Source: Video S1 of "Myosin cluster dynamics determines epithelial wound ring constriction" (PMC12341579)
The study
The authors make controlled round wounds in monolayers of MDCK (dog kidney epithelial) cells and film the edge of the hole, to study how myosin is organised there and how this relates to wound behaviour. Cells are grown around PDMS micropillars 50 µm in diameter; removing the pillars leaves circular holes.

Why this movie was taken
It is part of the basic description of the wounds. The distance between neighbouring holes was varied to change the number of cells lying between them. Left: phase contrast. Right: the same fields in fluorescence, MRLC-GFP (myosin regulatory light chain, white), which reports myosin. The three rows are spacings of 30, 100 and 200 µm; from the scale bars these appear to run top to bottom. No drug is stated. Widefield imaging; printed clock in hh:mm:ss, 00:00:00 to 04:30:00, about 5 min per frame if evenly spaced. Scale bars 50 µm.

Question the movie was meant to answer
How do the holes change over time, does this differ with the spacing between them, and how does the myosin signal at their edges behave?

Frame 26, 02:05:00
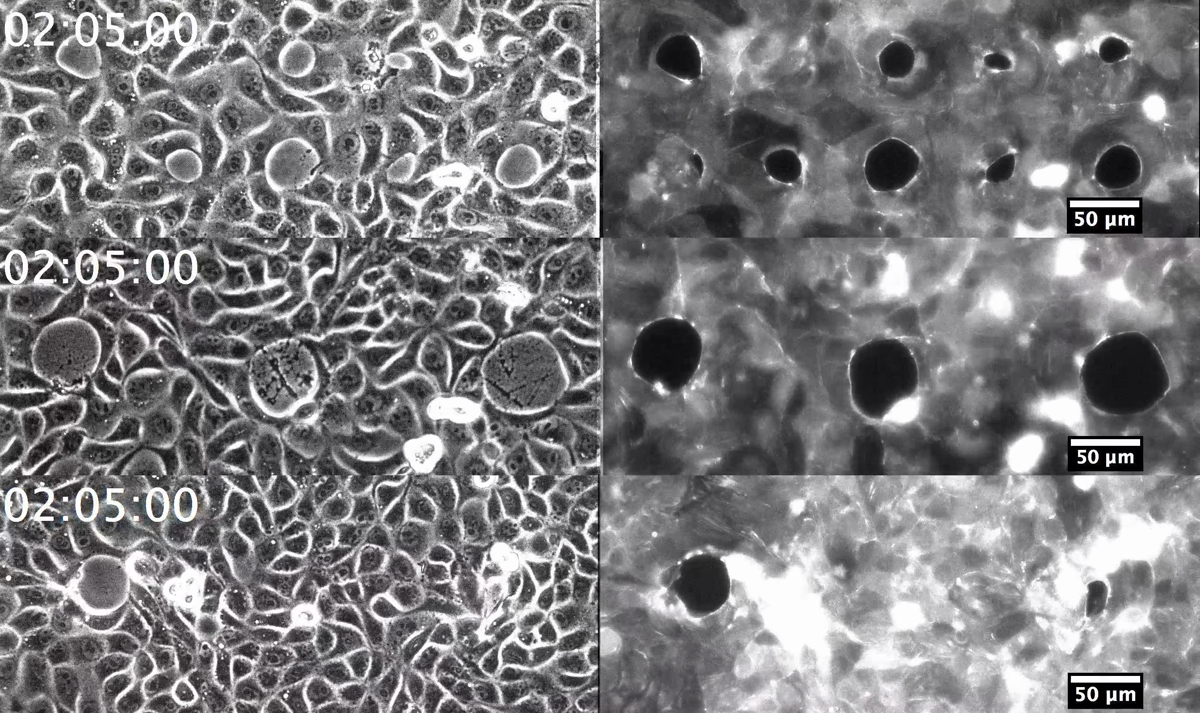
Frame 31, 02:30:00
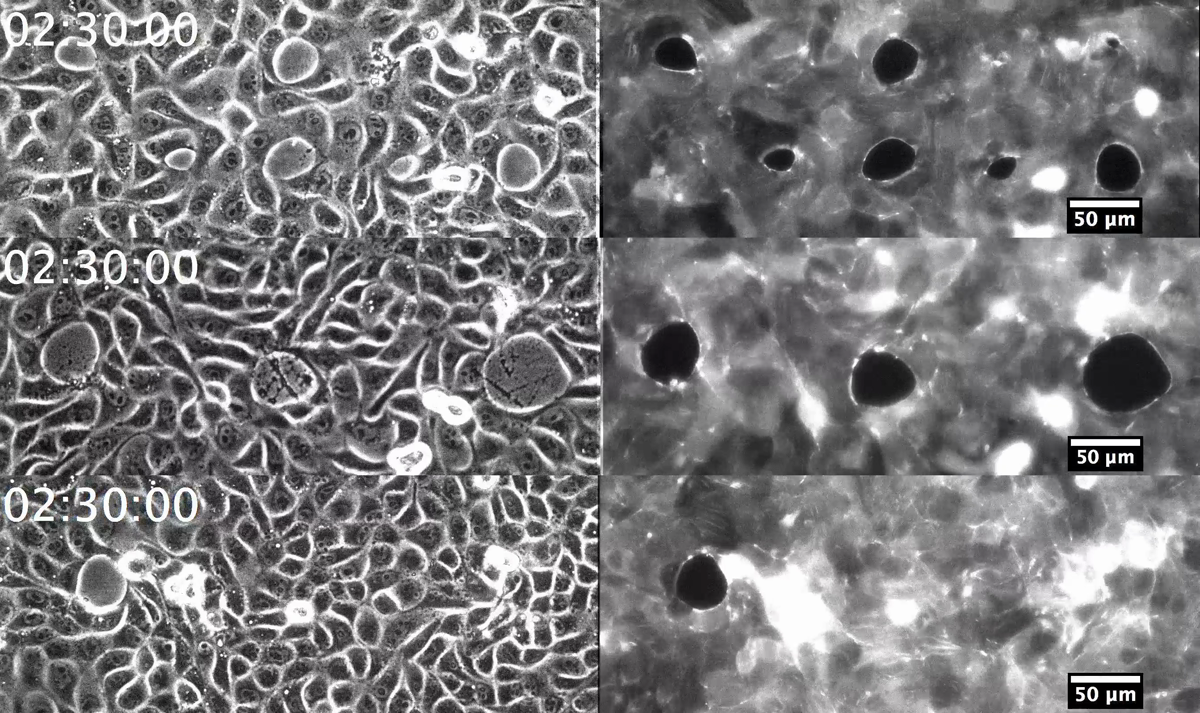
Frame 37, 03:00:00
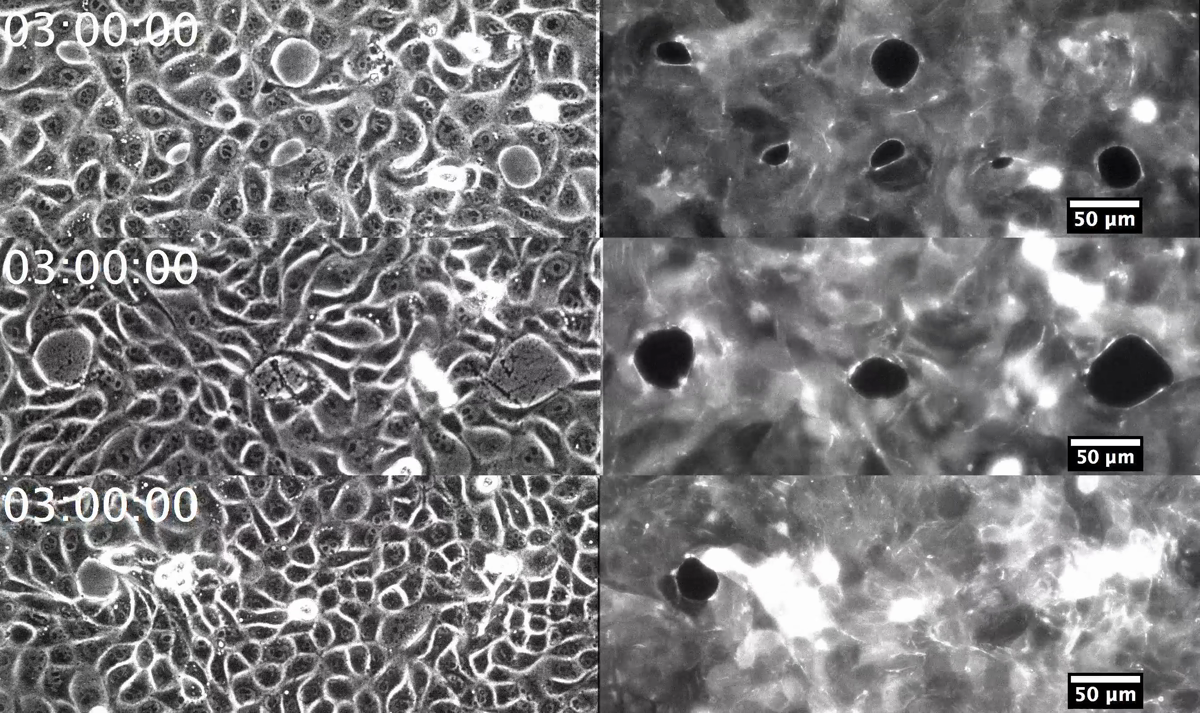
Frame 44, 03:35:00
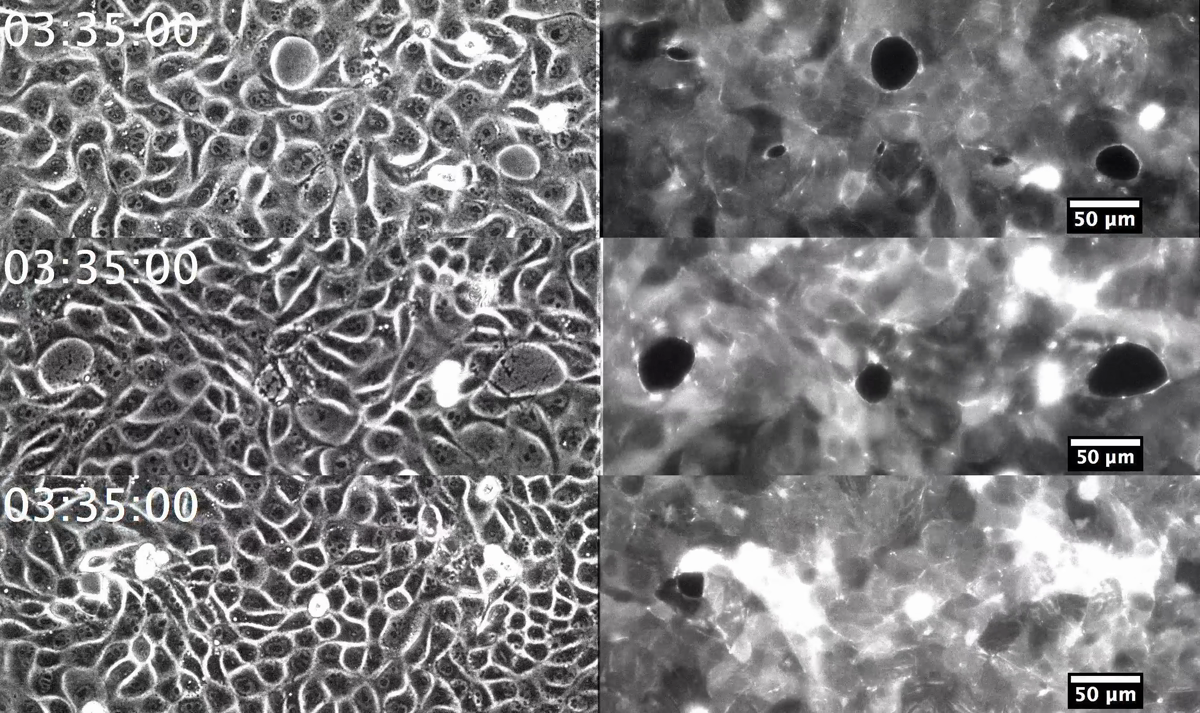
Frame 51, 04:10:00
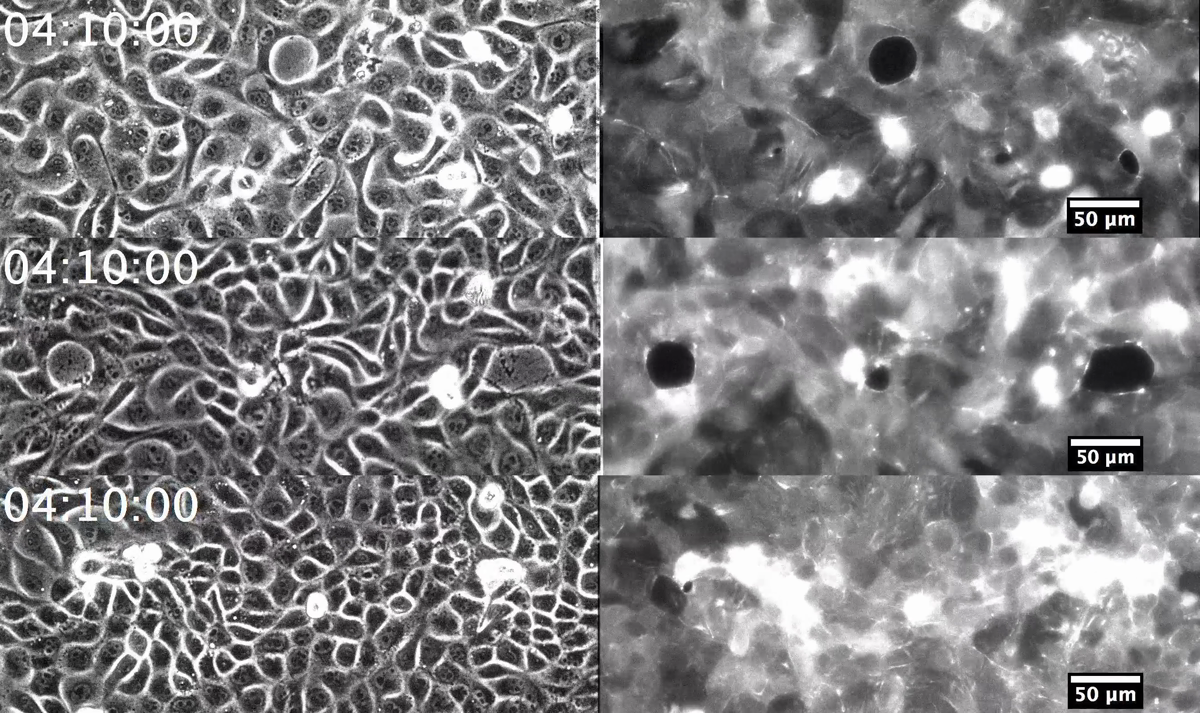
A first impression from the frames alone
A whole low-MRLC cell crosses a long-stalled hole behind a straight myosin-rich front. Seen: after about two hours of little closure, a dim cell with a nucleus fills the hole from one side while the far edge hardly moves; its front is a bright, nearly straight line cutting across the hole. Established: crawling and cable contraction are usually described as separate or cooperating edge modes. Inference: here one cell may crawl while its front carries a taut myosin bundle spanning anchors on the two flanks. The switch from stall to advance without a clear prior change in rim myosin suggests that a change in one cell, rather than myosin build-up, unlocks closure.

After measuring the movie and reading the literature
A flattening edge cell fills a stalled hole
In one of ten holes in a kidney-cell sheet, closure resumed after a pause almost entirely from one side, as a rounded rim cell flattened and spread behind a nearly straight myosin-lined edge; the cell looked dim mainly because it thinned, and similar pauses in other holes without such a cell mean it need not be what ended the pause.

The event is real, and it is one of ten holes in the 30 µm row. The third lower hole lost a third of its area in 35 minutes, paused for about 75-85 minutes, then closed from 01:45 to 03:35 (scale). Closure was one-sided: the lower-right rim moved about 22 µm in 70 minutes, the left and upper rims 2 µm or less. The advancing side flattened from a half-circle to a shallow arc. Both channels agree, and drift or spliced frames are excluded.

The reading must change. The cell is not shown to be low in MRLC. Traced back, it is a rounded, phase-bright cell at that rim. As it flattened, mean GFP fell from 1.55 to 0.69 of the panel while its outlined area grew from 323 to 833 µm2; the product dipped and then ended near its start (hand outlines). In widefield, thinning predicts this. The stall was shorter than stated, and the advance began earlier. 'Crawls' and 'taut' are untested: no protrusion is seen beyond the myosin line and no tension was measured.

The observation about myosin holds: lower-right rim myosin was level in the stall and fell during the advance, with no build-up. The cell began to lose its rounded look 15-25 minutes before the rim moved. But most of its area growth came after the rim had started, so being stretched by a moving rim remains possible.

The strongest evidence against 'one cell unlocks closure' is in the same row. Six of ten holes paused for 45 minutes or more, several with no rounded cell at the rim, and three pauses, this one included, ended within frames 21-23. During its pause every side of this hole was still, not only the side with the rounded cell. The cell may therefore explain where closure resumed, not why it paused or when it resumed. Dark residue on the hole floor is a weaker rival than it looked: it sat 1.5-4.5 µm ahead of most of that rim and was crossed without a pause.

Other movies scarcely test this: one ring seen to close does so from all sides; the others are blocked or do not close. A second hole here ended behind a flat front without a rounded or dim cell.

The paper does not report it; Fig S2 gives averages and ring speeds. Crawling with a cable, especially at flat edges and led by single cells, is known. This is a new case of a known kind, seen once, with cause untested.

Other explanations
1. Shared or common pause and restart (tissue or medium), with this cell only the side that yields. For: 6 of 10 holes pause; three restarts within f21-23; pauses in holes without a rounded rim cell. Against: U3 re-widens and L5 stays paused to about f36-40, so timing is not common to all. 0.35 for the stall and restart.
2. Substrate pinning by dark material on the hole floor. For: it lies just inside the stalled lower-right rim. Against: measured, the two main marks on that side sit 2-6 px (1.5-4.5 µm) ahead of the rim during the stall, and the rim passes them at f24-27 without a pause; only one small mark lies at the rim. 0.15.
3. Cable contraction alone. For: myosin line throughout; effective diameter falls 0.27 µm/min, the paper's ordinary mean of about 0.3. Against: sides with a similar cable stay put while the front gets flatter. 0.3.
4. Genuinely low-MRLC cell. Against: the tracked cell was brighter than the panel when rounded. 0.1.
5. Line belongs to an overlying or opposite cell. For: widefield, no membrane marker. Against: it bounds the hole in both channels and moves with the cell. 0.1.
6. Drift, splice or display artefact. Against: checks. <0.03.
Rivals 1-3 can combine; figures are not exclusive.

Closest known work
Nearest: PMC4510701 (opened, passages). Same: MDCK-type gap closure with crawling and cable coexisting, crawling effective at flat edges and cable ineffective at zero curvature, one cell often leading, some regions halting until neighbours catch up. Different: set by designed gap shape. Left as new: the link, in one hole, between flattening of a rounded rim cell and a one-sided restart with no rise in rim myosin. PMC4309897 (opened, passages): non-adhesive gaps close by cable; adhesive micropillar gaps mainly by crawling with edge actin reinforcement; different cells and 100 µm size. Abstracts only, not opened: PMC12527913 (crawling at convex, purse-string at concave edges), PMC3053312 (MDCK wounds close without purse strings), PMC7810754 (lamellipodia plus discontinuous cables in extrusion). Searches on dividing or rounded cells at gap edges returned no match; they cover titles and abstracts only.

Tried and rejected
First calibration (41 px) was wrong; corrected to 68 px. S-sector rim peak rise at f17-21 (about 121 to 185-190) tested as myosin build-up: the grey behind it rises too (about 101-113 to 162), so a bright neighbour explains it, though a local rise there cannot be fully excluded. Claim that the rounded cell caused the stall: dropped, since 6 of 10 holes pause. Claim that the stalled rim sat on the residue: narrowed after measuring 1.5-4.5 µm distances (f37-40 distances there are unreliable because other dark areas exist). Middle-row centre hole as a second case: bright cell at rim f18-28, no clear stall, not counted. A neighbour shows a metaphase plate at f6; whether the rim cell is itself newly divided is unknown.

